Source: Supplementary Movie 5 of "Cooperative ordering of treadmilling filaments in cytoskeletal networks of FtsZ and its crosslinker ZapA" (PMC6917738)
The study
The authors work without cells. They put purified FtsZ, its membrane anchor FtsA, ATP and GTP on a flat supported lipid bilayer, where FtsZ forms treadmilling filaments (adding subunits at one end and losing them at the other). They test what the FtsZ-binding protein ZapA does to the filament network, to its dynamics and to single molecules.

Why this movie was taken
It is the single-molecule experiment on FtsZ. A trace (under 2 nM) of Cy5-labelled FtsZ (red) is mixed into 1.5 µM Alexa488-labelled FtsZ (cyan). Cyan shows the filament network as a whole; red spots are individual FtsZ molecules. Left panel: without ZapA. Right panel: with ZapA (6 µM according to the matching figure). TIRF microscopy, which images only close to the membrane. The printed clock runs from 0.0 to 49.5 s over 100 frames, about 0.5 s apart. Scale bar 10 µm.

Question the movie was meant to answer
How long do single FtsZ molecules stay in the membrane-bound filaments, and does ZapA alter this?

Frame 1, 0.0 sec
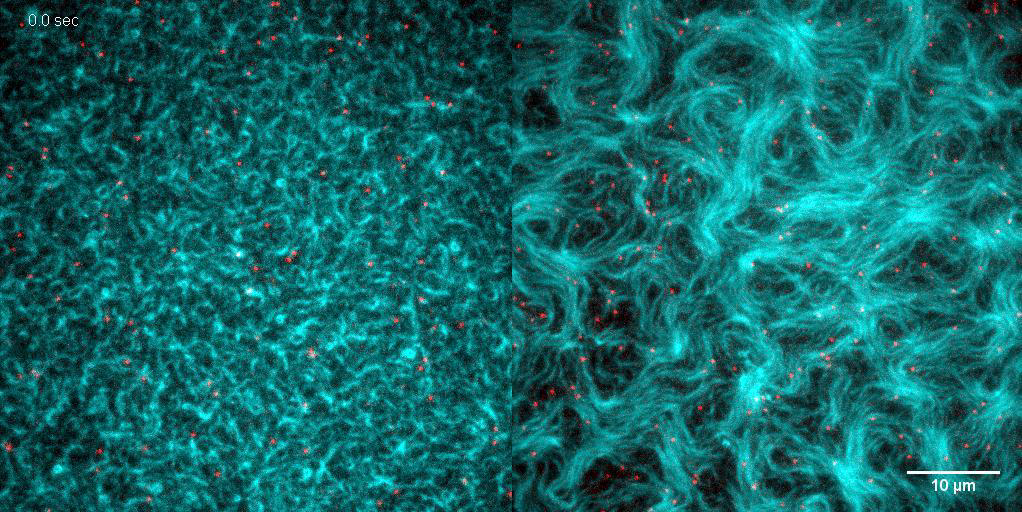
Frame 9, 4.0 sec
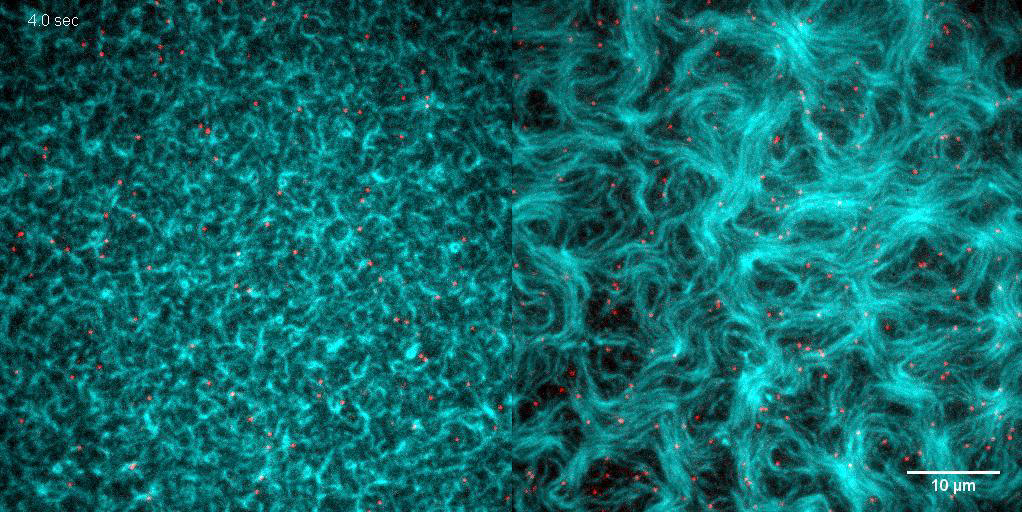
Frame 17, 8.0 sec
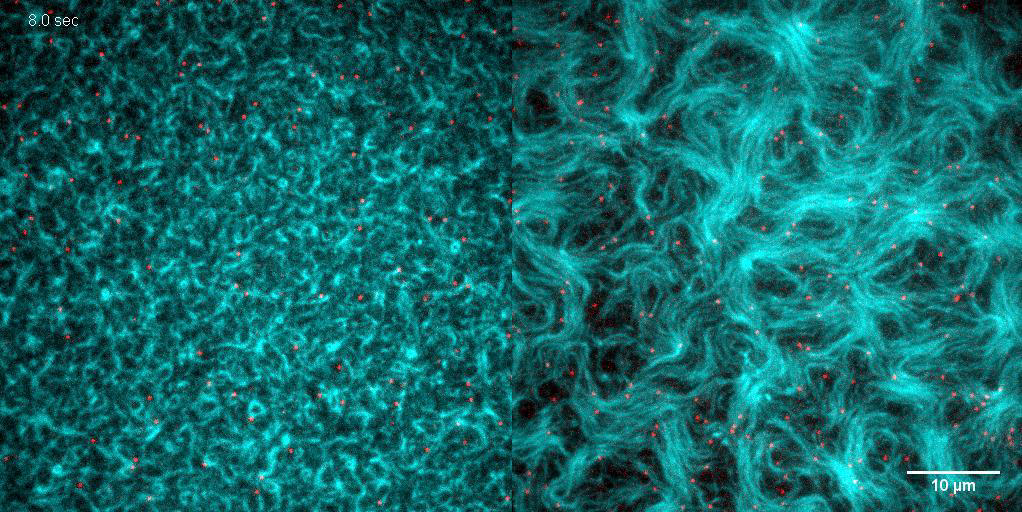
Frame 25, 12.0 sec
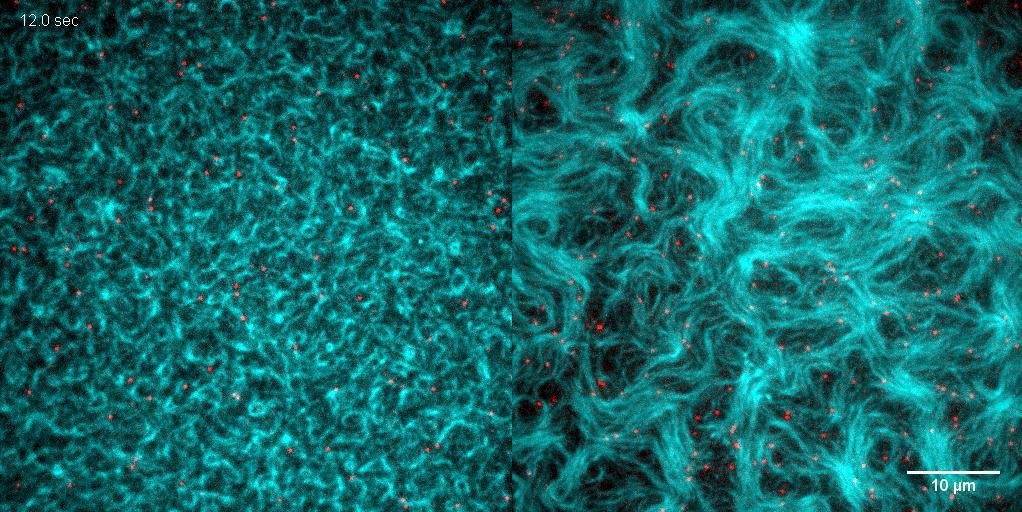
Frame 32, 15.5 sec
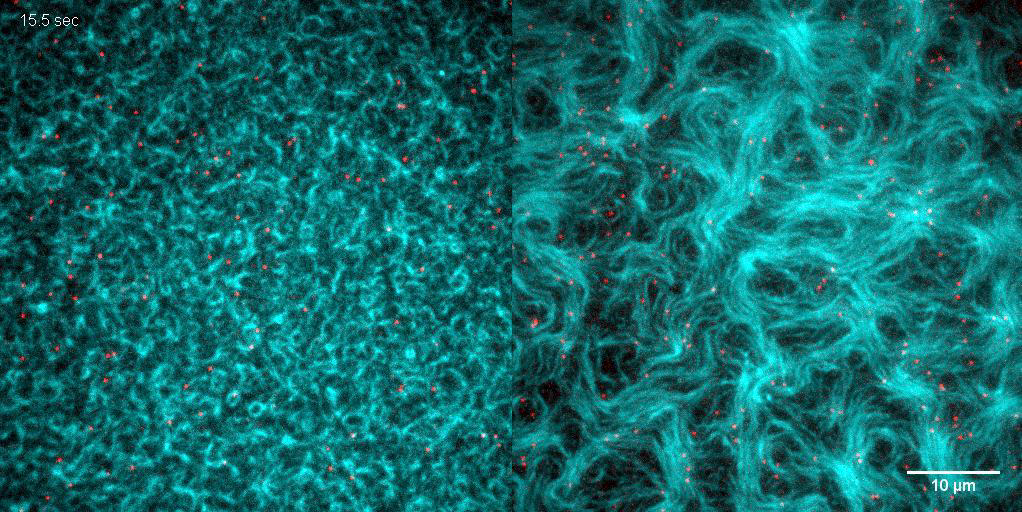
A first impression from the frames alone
Bleaching may set most of the apparent residence time and could hide a ZapA effect. Measured in the notes: stays of 3.6 and 3.7 s, while bulk FRAP recovers half its signal in about 7 s in both networks. Inference: a 3.6 s mean corresponds to a half-time near 2.5 s, well below 7 s. If FRAP reports subunit exchange simply, loss by exchange is about 0.10 per s against a total loss of 0.28 per s, leaving about 0.18 per s, roughly two thirds, for bleaching. Equal stays would then partly reflect equal laser exposure, and the stated limits of -0.3 to +0.4 s would allow roughly a 30 to 40% change in true exchange rate. Established: rebinding can slow FRAP, so the mismatch has another possible source. A steady number of bound spots does not exclude bleaching, because fresh molecules arrive from solution.

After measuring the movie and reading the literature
Dye bleaching shortens FtsZ stays; authors corrected it
Single FtsZ molecules seem to stay about 3.5 s in this movie, but the paper gives 6 to 6.6 s after correcting for dye bleaching, so bleaching may make up a third to a half of the apparent loss, although this one movie cannot prove it.

How long an FtsZ subunit stays in a treadmilling filament sets, with speed, the filament length. A fluorescent subunit can vanish because it leaves or because its dye bleaches. The finding says bleaching is about two thirds of the loss here and may conceal a ZapA effect.

What is missing comes first. The deciding tests, several intervals and immobilised Cy5-FtsZ, cannot be run on these files. Two partial tests went against large bleaching: spot number is flat from frame 1 (earlier illumination, undocumented, would explain this), and in the right panel loss does not rise with brightness (-0.03 +- 0.22 of loss). The left panel was unusable.

The numbers hold. In both panels of this one movie (968 and 1651 tracks) stays are about 3.6-3.7 s, less at a permissive threshold, with loss of 0.24-0.25 per s. Simulation shows that the tracker does not shorten stays. Movie 4 recovers half its fluorescence in about 7.5 s.

The explanation is partly right and largely anticipated. The Methods say that single molecules were recorded at intervals of 114 ms to 1 s to correct for photobleaching. Reported lifetimes, 6.59 s (5 experiments) and 6.01 s (6), are almost twice the raw stays. If they apply to this field, non-exchange loss is 34-45%, not two thirds. That is inference, not measurement. The larger figure treats FRAP as simple exchange, but rebinding can slow recovery and the Movie 4 curve has a lag. A later paper with a similar assay uses the same kind of interval correction (PMC9098913).

Could a ZapA effect be hidden? Main-text values allow a lifetime change of -29% to +11% (95% CI), so the room for a 30-40% change in exchange survives only towards faster exchange. The supplement lists slightly different lifetimes, which weakens that interval.

Two cautions concern the file. Cyan changes per frame as much as Movies 1 and 4 do in about 3 s, and red spots show almost no spatial relation to cyan, whereas a similar test finds one in Movie 9. The channels may come from different times or fields, or the clock may not fit both. If red frames were 1 s apart, raw stays would match the published lifetimes without much bleaching. This does not show that the published lifetimes are wrong.

One detail is seen but unexplained: loss speeds up with age in both panels, unlike in simulations. Loss at a shrinking end could do this; so could two-dye spots.

Overall: a reasonable concern, already handled by the authors, probably overstated in size. Raw data at each interval would settle it.

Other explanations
1. Bleaching about two thirds of loss (the finding). For: FRAP time constant of about 10 s against a 3.6 s stay. Against: corrected lifetimes imply about 40%; youngest tracks are lost at 0.14-0.20 per s in 4 of 4 panel/threshold sets, which caps an age-independent process at roughly 55-80% of loss; flat counts. Not excluded. 12%.
2. Clock: true interval of red frames longer than 0.5 s. For: cyan changes per frame as over about 3 s in Movies 1 and 4; at 1 s per frame, inside the stated range, raw stays would be about 7 s and match the published ones with little bleaching. Against: red and cyan are not matched in this file, so cyan timing does not fix red timing; 0.5 s is also inside the range. 18%.
3. Little bleaching, real exchange near 0.25 per s. For: flat counts and no brightness slope in the right panel. Against: published corrected values; slower FRAP. 10%.
4. Lost tracks instead of bleaching. Simulation shows the tracker does not shorten stays; blinking was not simulated, so a blinking share stays inside the 34-45%.

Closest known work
Nearest, both opened: PMC6917738 (source): same experiment, interval-varied bleaching correction, corrected lifetimes; does not state the bleaching share. PMC9098913 (passages): appears to be the same assay; Cy5-FtsZ and FtsA molecules at 0.1-2 s intervals, lifetime regressed on interval; no ZapA comparison in the passages read. Left as new: only a rough size for the uncorrected bleaching share and the confidence limits on a ZapA effect.
PMC8079713 (opened, passages): FtsZ filament lifetimes in living cells; another question.
PMC5979038, PMC7320174: seen in search lists, not opened. Ref. 36, the cited method, was not found in the text or searches.

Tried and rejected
Brightness gradient as a bleaching test: a first grid version gave a positive left slope, but it changed sign with threshold; left rejected, right kept as evidence against large bleaching.
Cyan change at spot appearance and loss: the jump is red leaking into the green channel; rejected as a test of exchange.
Cyan-red registration: in Movie 5, cyan before spots appear and after they vanish is barely or not enriched (left -0.7 +- 0.7, 1530 readings; right 0.9 +- 0.4, 2876 readings, about 2 SE; expected 10.1 and 7.7 if proportional), with no convincing peak at any shift or flip (max z 3.8-4.9, scattered). A similar, not identical, test on Movie 9 finds a peak at (2,-5) px, z = 23. Either the channels of Movie 5 do not show the same time or place, or the spots ignore bundles; untested which.
Growth-speed tracker under-responded to subsampling; its 200 nm/s for Movie 5 is not used.
Fixed ZapA spots in Movie 9: 188 runs of at least 10 frames against 1 after shuffling, lost at 0.20 per s: a ceiling on Cy5 bleaching there, compatible with every rival; laser power may differ.
A check returned nothing; rerun as a check.

